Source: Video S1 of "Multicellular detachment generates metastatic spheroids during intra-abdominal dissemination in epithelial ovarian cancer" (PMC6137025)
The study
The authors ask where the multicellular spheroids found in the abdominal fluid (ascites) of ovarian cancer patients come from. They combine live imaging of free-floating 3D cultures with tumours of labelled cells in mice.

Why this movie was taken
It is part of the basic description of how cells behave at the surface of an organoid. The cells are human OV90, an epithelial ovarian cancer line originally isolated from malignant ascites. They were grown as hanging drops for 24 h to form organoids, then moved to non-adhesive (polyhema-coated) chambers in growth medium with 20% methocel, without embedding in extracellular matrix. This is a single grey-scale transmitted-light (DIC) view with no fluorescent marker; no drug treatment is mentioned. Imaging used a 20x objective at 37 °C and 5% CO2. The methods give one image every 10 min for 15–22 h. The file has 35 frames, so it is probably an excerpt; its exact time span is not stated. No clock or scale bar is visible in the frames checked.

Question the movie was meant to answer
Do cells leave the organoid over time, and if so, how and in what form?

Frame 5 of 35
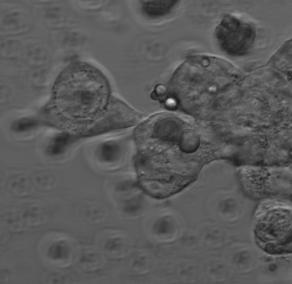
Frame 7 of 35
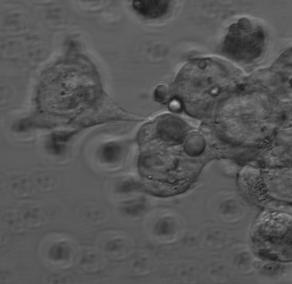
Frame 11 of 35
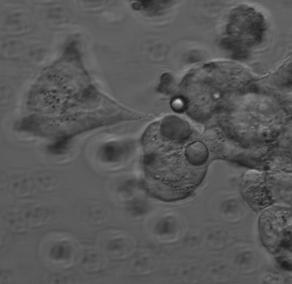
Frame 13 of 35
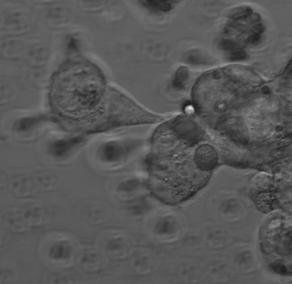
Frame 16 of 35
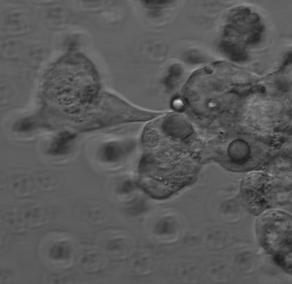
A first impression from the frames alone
Cells on a supposedly non-adhesive floor keep fixed holding points and return to the same spots. Seen: the dark tips hardly move while the cell body rounds and re-spreads. The upper tip almost disappears in frames 8-9 and is withdrawn from in frame 23, yet the corner returns to almost the same place in frames 10 and 24. Nearby blurred bodies and background marks are also stationary, which suggests that the tips lie close to a fixed surface. Known: retraction fibres can guide re-spreading. Inference: the cell has found or deposited local attachment sites on the polyhema, or grips debris. This matters because the assay is meant to be free-floating.

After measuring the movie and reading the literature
One cell regrips a "non-stick" chamber floor
In one movie of a culture described as free-floating, one tumour cell leaving its clump holds on at up to three spots, at least two of them fixed in the chamber, and twice pulls back from one spot and returns to it, where a small mark was already visible.

First, the limits. This is one unit in one movie, with no depth information and no adhesion marker. Contact with the floor is therefore inferred.

Video S1 shows OV90 cells leaving an organoid in a chamber meant to be non-adhesive. The first reader saw three fixed tips on the outermost unit. Two of the three hold up.

The chamber gave its own ruler: faint marks and isolated blurred blobs jitter together, so they belong to the chamber. Once this drift is removed, the left tip stays within a few pixels for 26 frames. The upper tip is found within a 5-pixel span sideways in 22 of 22 occupied frames, in a search band 60 pixels wide; its height is less exact. It withdraws in frames 8, 9 and 23 and is back in 10 and 24. The lower tip wanders but never lets go.

Under the upper tip lies a mark that was visible before the cell arrived. On withdrawal its fine texture reappears (match 0.60, 0.71, 0.71, against 0.20-0.54 while covered). Without filtering, frame 8 does not separate, so two of three withdrawals are firm. After final release the match falls to zero and the spot turns bright, while untouched marks keep their pattern. The left site also shows a mark, but only after release, so it may be residue.

The simplest account is that the cell grips features fixed to the chamber, probably the floor, and releases them one at a time. Whether those features are flaws, deposits or adhesions the cell made itself is open, because only one site shows a mark that came first. Against a fully fixed set of feet, one foot-like blob by the second cell moved about 4 pixels when the stalk broke.

The ingredients are known. Cells re-spread to old footprints along retraction fibres, and gaps in a repellent coat allow local adhesion. The paper calls the model free-floating; its Fig. 1c shows these tips without comment, and Fig. S2 shows round OVCAR3 cells without them. None of the five other movies clearly repeats it; S2 is suggestive only.

What remains is a caution about one illustrated event: this group did not look fully free-floating. Whether the grip helped break the stalk is untested; an attempt to measure recoil failed. The mouse lineage tracing is not affected. Z-stacks, vinculin or fibronectin staining, and repeats in hanging drops would decide.

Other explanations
(1) Self-made adhesions with retraction-fibre memory. SEEN: return to the same place. FOR: known behaviour; the left mark could be residue. AGAINST: the upper mark was there first, 1 site. As sole reason for the sites: 0.35; compatible with floor contact.
(2) Tips held in methocel or on fibres above the floor. FOR: no depth information. AGAINST: 22 of 22 returns in x against chamber marks, and overlap with a mark. 0.1.
(3) Debris stuck to the cell. AGAINST: the tip fades on withdrawal and reappears in place. 0.03.
(4) Optical dust or stage jitter. AGAINST: marks and blobs share the chamber's jitter. 0.02.
(5) Tips on marks by chance. FOR: a crowded floor and a post hoc test on two sites. Real possibility, included in the 0.5 above.

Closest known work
Nearest: PMC7614879 (opened): retraction fibres keep a memory so daughters re-occupy the mother's footprint. Same: return to old holding points. Differs: mitotic cells, adhesive surface.
PMC8759655 (opened): removing a non-adhesive coat locally makes adhesive areas. Same: local sites in a repellent coat. Differs: deliberate pattern, Dictyostelium and Cos-1.
PMC10165398 (opened): partial loss of adhesion drives rounding with retraction fibres. Differs: enzyme treatment.
PMC9977464 (opened): collective detachment of ovarian lines including OV90; detached spheroids make matrix; polyHEMA used to prevent attachment. No residual grip in the passages read.
PMC6158801 (opened): even poly-HEMA coating is called laborious. PMC4030890 (opened): poly-HEMA used to prevent attachment.
Left as new: one instance of hold, release and return at a pre-marked spot in a supposedly free-floating detachment assay.

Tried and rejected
Registration by phase correlation failed on a library argument and was replaced by patch matching. Template tracking of the lower tip hit its window edge. A narrow-window scatter of the upper tip was replaced by a wide band because the window forced a small spread. Texture coverage as an overlap test was dropped: 38-78% of the floor counts as marked. Left-site match while occupied (0.50-0.71) cannot show that the mark came first. An attempt to measure recoil at the stalk break, by following a dark body in the second cell, jumped between objects, so no pulling force is claimed. Eight searches gave no report of this behaviour; not finding it is not proof of absence.

